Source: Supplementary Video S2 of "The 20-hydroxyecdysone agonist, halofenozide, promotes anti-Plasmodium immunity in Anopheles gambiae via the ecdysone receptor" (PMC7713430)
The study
The authors apply halofenozide, a non-steroidal agonist of the insect hormone 20-hydroxyecdysone, to adult female Anopheles gambiae mosquitoes and test how it affects infection with the rodent malaria parasite Plasmodium berghei. They also test the compound directly on cultured parasites, with no mosquito present.

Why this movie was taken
It is one of a pair (S1 and S2) comparing control and halofenozide-treated ookinetes, the motile parasite stage. From the order in the text this should be the halofenozide one and S1 the acetone control, but the caption does not say so. GFP-expressing P. berghei (green) were cultured for 24 h at 19 °C with halofenozide (0.5 µg/µL in acetone, diluted 1:1000) or acetone alone, then mixed with an equal volume of basement membrane gel and filmed at room temperature under a coverslip. Single panel, fluorescence microscope, 20× objective, one frame every 15 s for 15 min. No clock or scale bar is visible in the frames supplied.

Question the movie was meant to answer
Do ookinetes cultured with the compound move in the gel, and if so, how?

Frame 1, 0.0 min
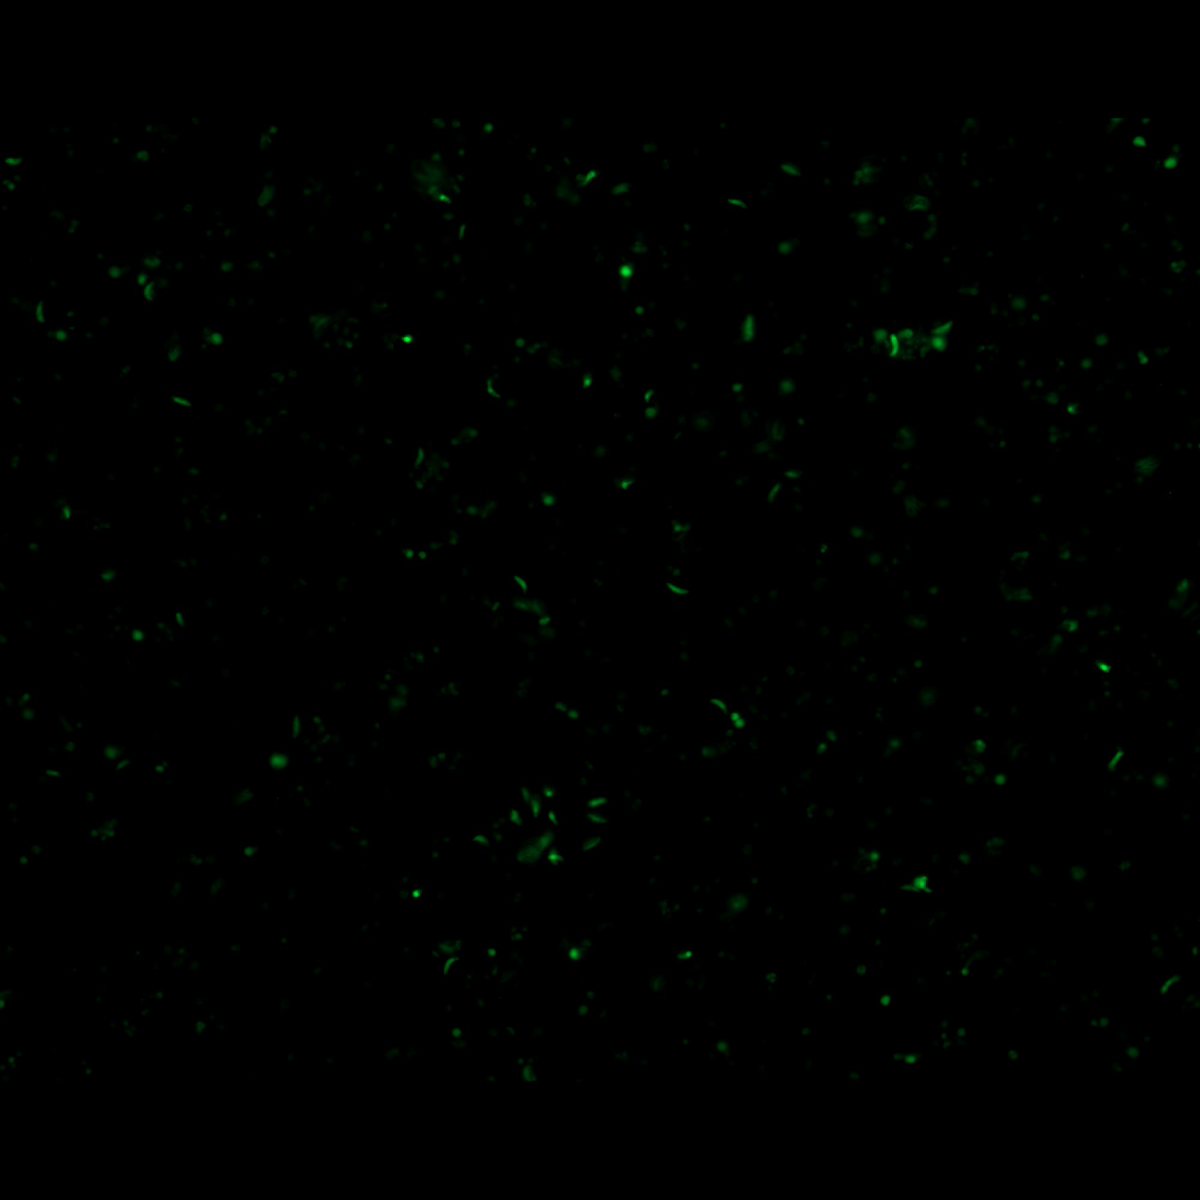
The Plasmodium berghei ookinete is a polarised, motile cell that develops from the fertilised zygote in the mosquito's blood meal. It must cross the midgut wall and settle beneath the basal lamina to become an oocyst. Other work shows that it glides without cilia or crawling protrusions: micronemes at its apical end secrete adhesins such as CTRP, and an actin-myosin motor beneath the plasma membrane drives them rearward, pushing the cell forward. In a three-dimensional gel, its curved, chiral body typically follows a corkscrew path.

Halofenozide activates the insect ecdysone receptor, and Plasmodium has no known counterpart. Culture without a mosquito therefore asks whether the drug harms the parasite directly, by blocking either ookinete development or gliding.

After 24 h, development has clearly reached the ookinete stage in part of this population: slender GFP-positive crescents lie scattered singly and in a few clusters, including a loose, roughly radial group. Rounder GFP-positive cells are probably unfertilised females, zygotes or arrested forms, although crescents seen end-on can also look round. Blurred cells lie at other depths in the gel. Retained GFP suggests many cells are intact, but one frame cannot show whether their motors are working.

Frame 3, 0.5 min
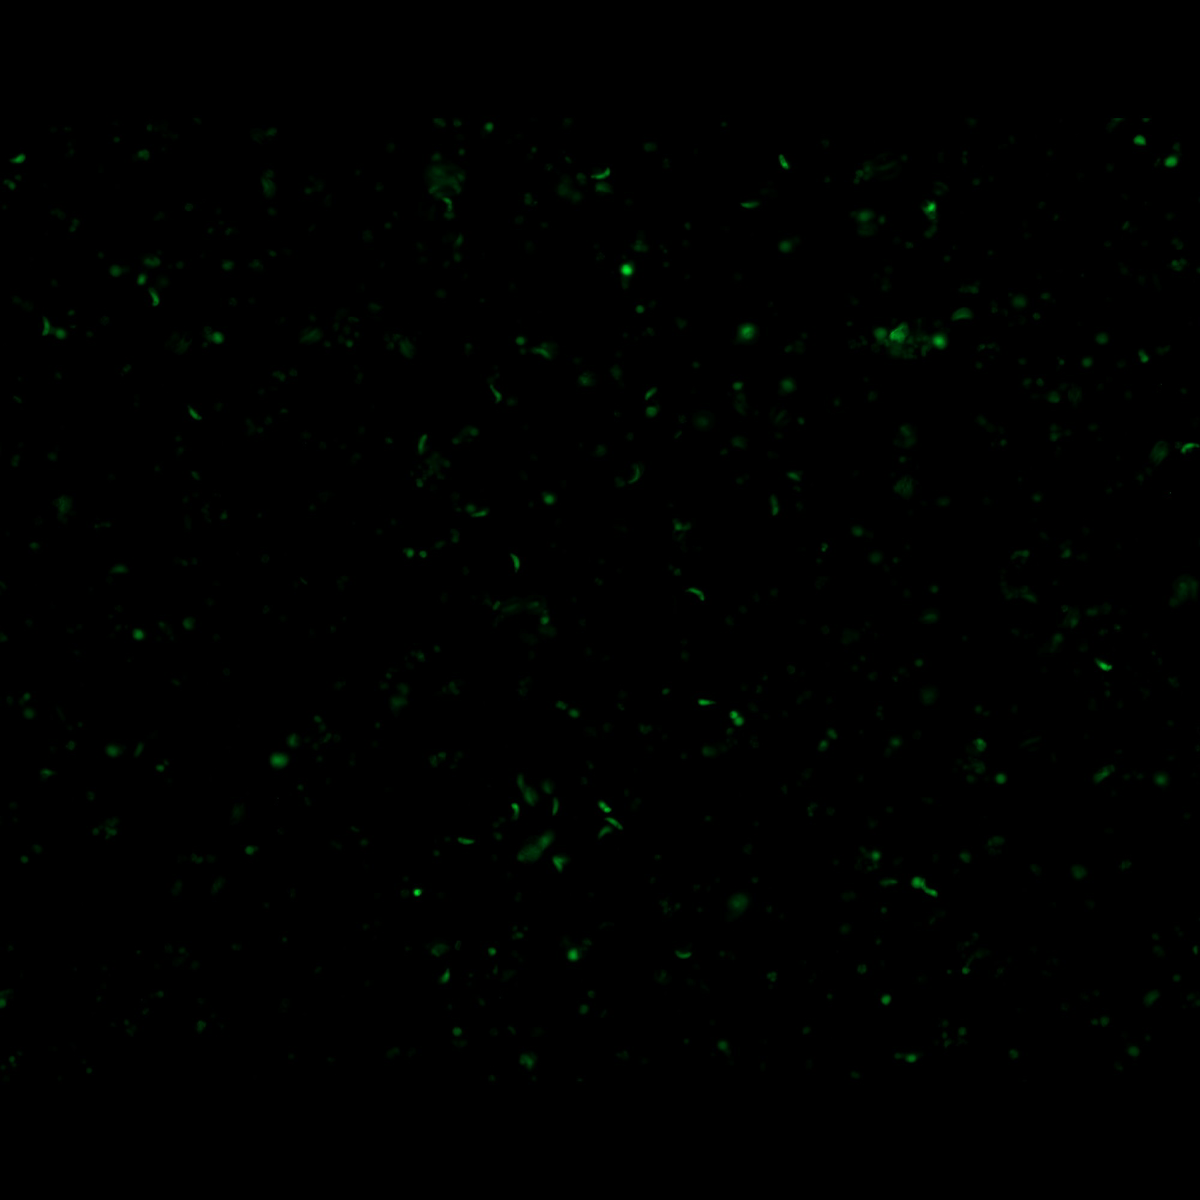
Many ookinetes are gliding, so their actin-myosin motors and surface adhesins are working. Crescents advance along separate headings, the quickest by roughly a body length in 30 s, while round cells nearby stay fixed. Drift or gel flow would carry both together, so the parasites are propelling themselves.

The gliding looks helical. One isolated crescent near the centre advances as its curve flattens and then bows the opposite way, as expected if a rigid curved body rolls about its long axis. This roll probably comes from adhesins being pulled rearward along a spiral track. Other cells pitch through the gel: one compact spot lengthens into a crescent, while an elongated cell shortens to a round profile. That confirms that some round shapes are end-on ookinetes.

Several cells at the edge of the radial group have moved outward on opposite sides. If this is the halofenozide culture, the drug has not abolished motility, but its effect on speed needs the control.

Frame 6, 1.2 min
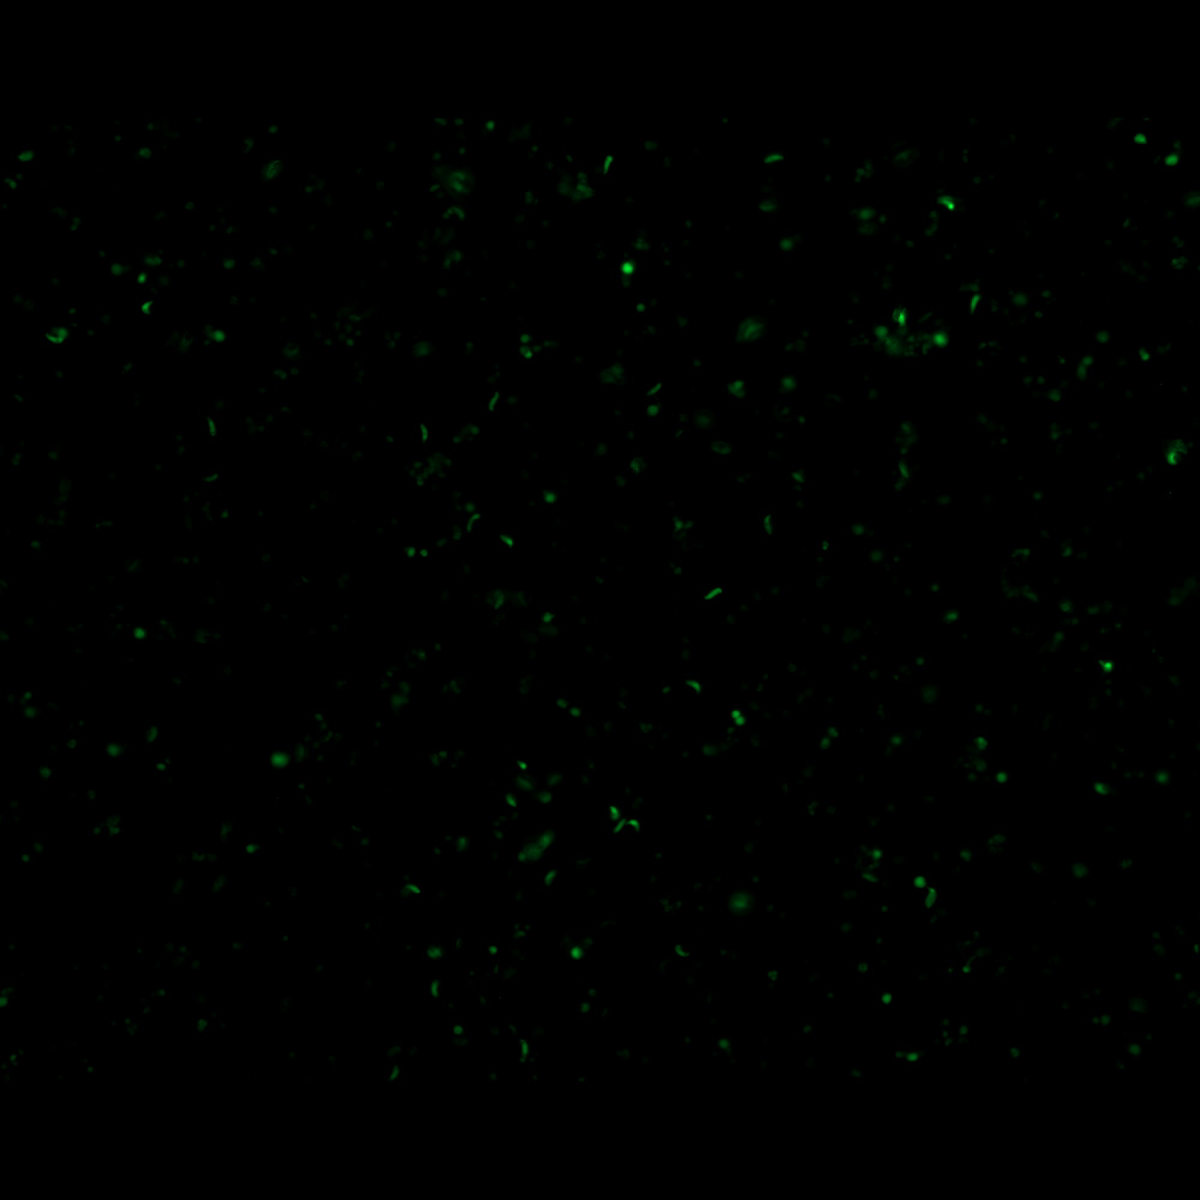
The ookinetes keep gliding, and the roll suggested earlier can now be followed step by step. The isolated central crescent bows one way, passes through a kinked profile, bows the opposite way after 30 s, then lies obliquely by 1.2 min, having advanced about a body length. A neighbour also progresses steadily while its long axis tilts and swings back. Rolling coupled to forward travel fits a corkscrew path, probably because the motor drags adhesins along an oblique track around a rigid, microtubule-supported body.

Headings also change in depth: one compact bright cell opens into a crescent, while another crescent contracts to a spot. Several round cells stay put throughout, so the gel is not carrying the ookinetes.

Contacts do not stop movement. One crescent beside a stationary round cell swings around it, perhaps temporarily adhered, and another protrudes from a clump's edge. Sustained gliding argues against acute paralysis if this is the drug-treated culture.

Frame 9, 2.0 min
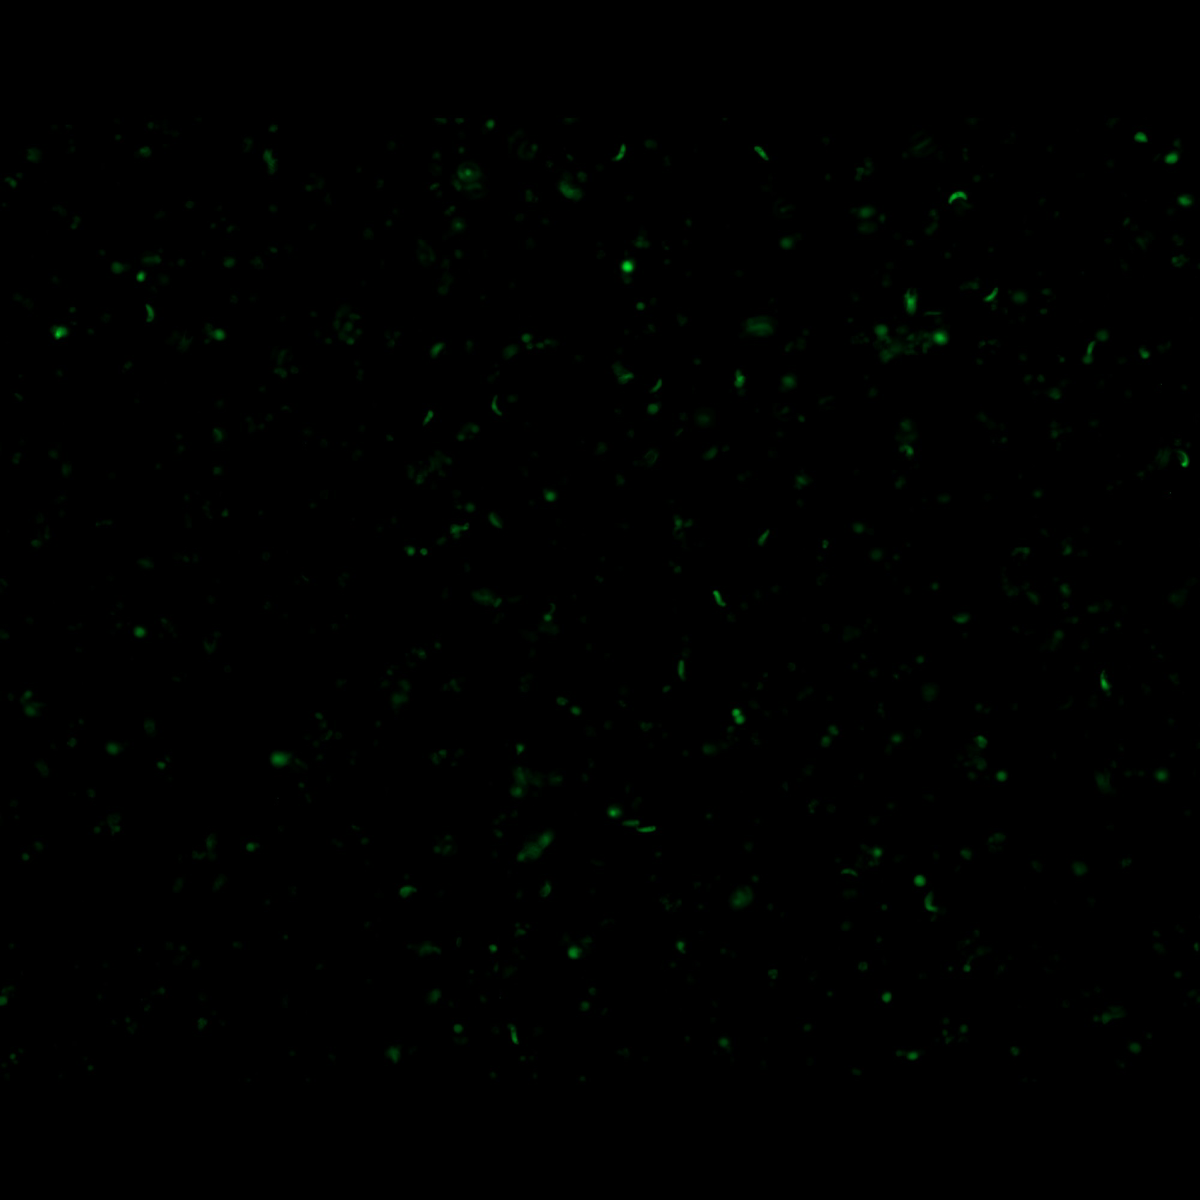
The ookinetes keep gliding along corkscrew paths, and repeated pitching shows that these paths run through the gel's depth. Near the clump, one crescent opens into an arch, flattens and then tilts the opposite way, advancing about a body length in 45 s. Another, near the upper edge, stays a compact spot until about 1.5 min, then swings into a full arch, so it was an ookinete seen nearly end-on.

Forward progress is uneven. The isolated central crescent shortens towards a spot, then lengthens at a new angle with little sideways displacement, probably because it is travelling mainly in depth. Three crescents from one side of the radial group behave differently from each other. Two that touch form a wavy line, then straighten end to end as they glide away; the third shortens to a round profile by 1.5 min and stays put, having pitched end-on. The follower of the pair may be using a path the leader opened, though chance alignment is possible.

The cell beside the stationary round parasite reorients but gains little ground, consistent with adhesion. The truly round cells hardly shift, which rules out bulk flow.

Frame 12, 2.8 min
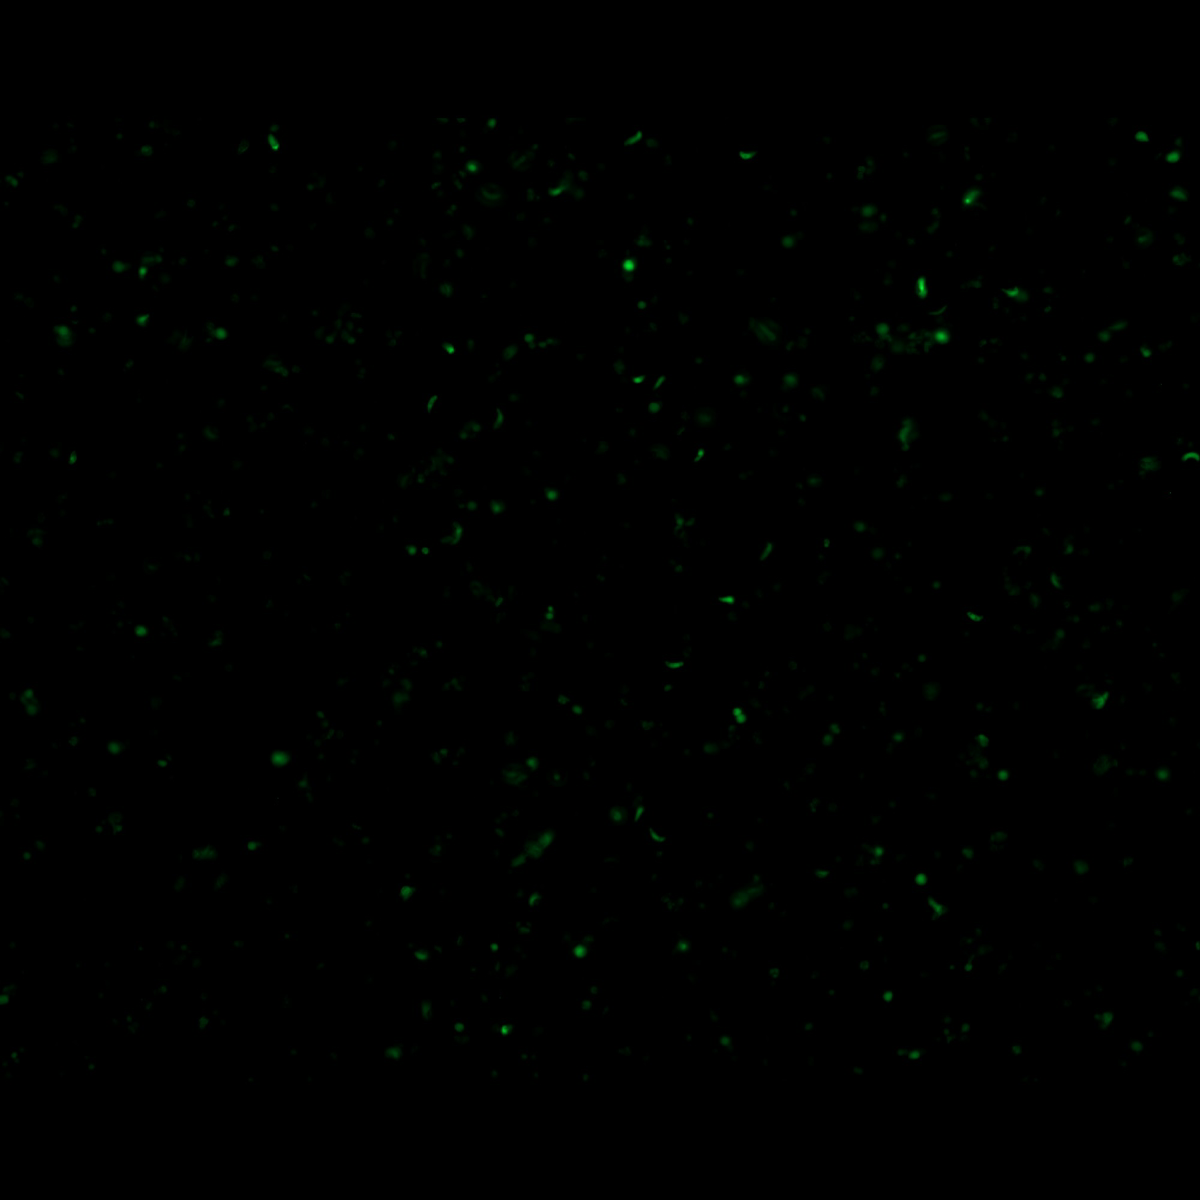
The ookinetes are still driving themselves through the gel, and their movement repeatedly combines forward travel with turning in depth. One above the clump stays arched at 2.2 min, contracts to a spot by 2.5 min, then begins to lengthen again. Another at the far edge of the field does the same, from crescent to bright spot to full arch. These returns within 30-45 s fit a rigid curved cell carried around a helix, with brightness rising probably because its length lines up with the optical axis.

Progress varies between cells: one thin crescent covers about a body length in 45 s, while the central crescent changes its profile more than its position.

The touching pair has now separated, with the rear cell swinging upright as the front one veers away. That weakens my shared-path suggestion; chance alignment is likelier. The cell beside the stationary round parasite has edged away, so any adhesion was temporary.

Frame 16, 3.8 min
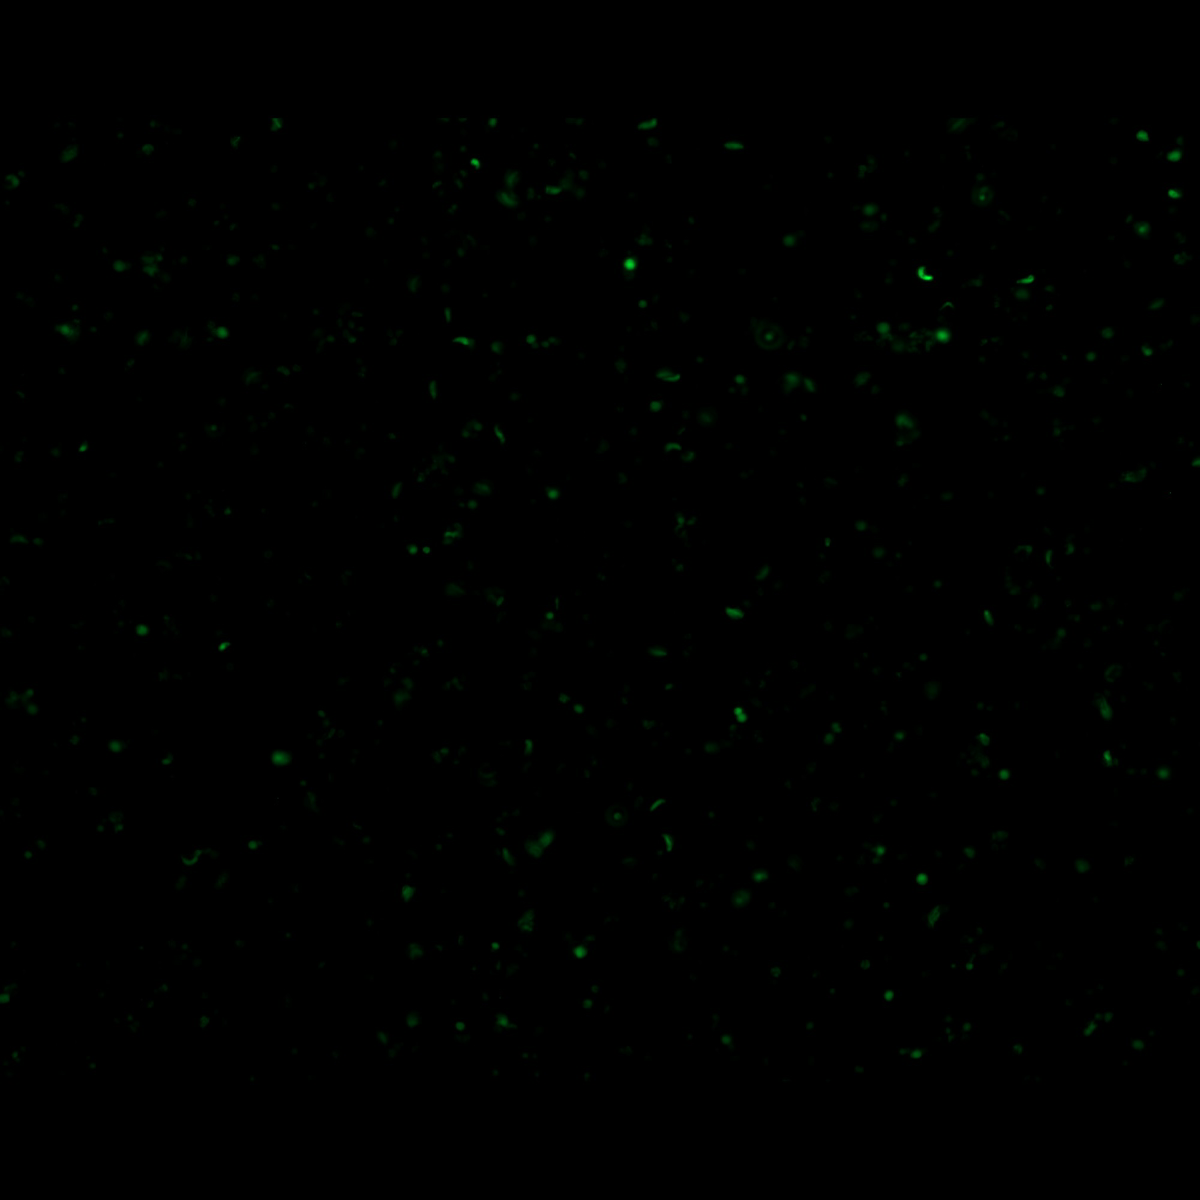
The ookinetes keep gliding, and their body rotation now stands out against limited net advance. Above the clump, one parasite opens from a straight profile into an arch, shortens to a bright spot, then curves another way by 3.8 min, having shifted only about half a body length sideways. Its motor is evidently still turning it, so it is probably circling tightly or travelling mostly in depth. An ookinete that left the radial group also changes profile and moves on about a body length, while another draws away from the blurred body at the group's centre, so the group is still shedding parasites.

Depth travel explains some apparent losses and arrivals. A bright parasite becomes a faint ring around a central point, an out-of-focus pattern, while another sharpens into view where nothing bright lay at 2.8 min. Many round cells keep both focus and position, arguing against stage or gel movement. The ookinete that had turned end-on beside the separated pair now shows such a ring without moving sideways, so it is probably gliding along the optical axis.

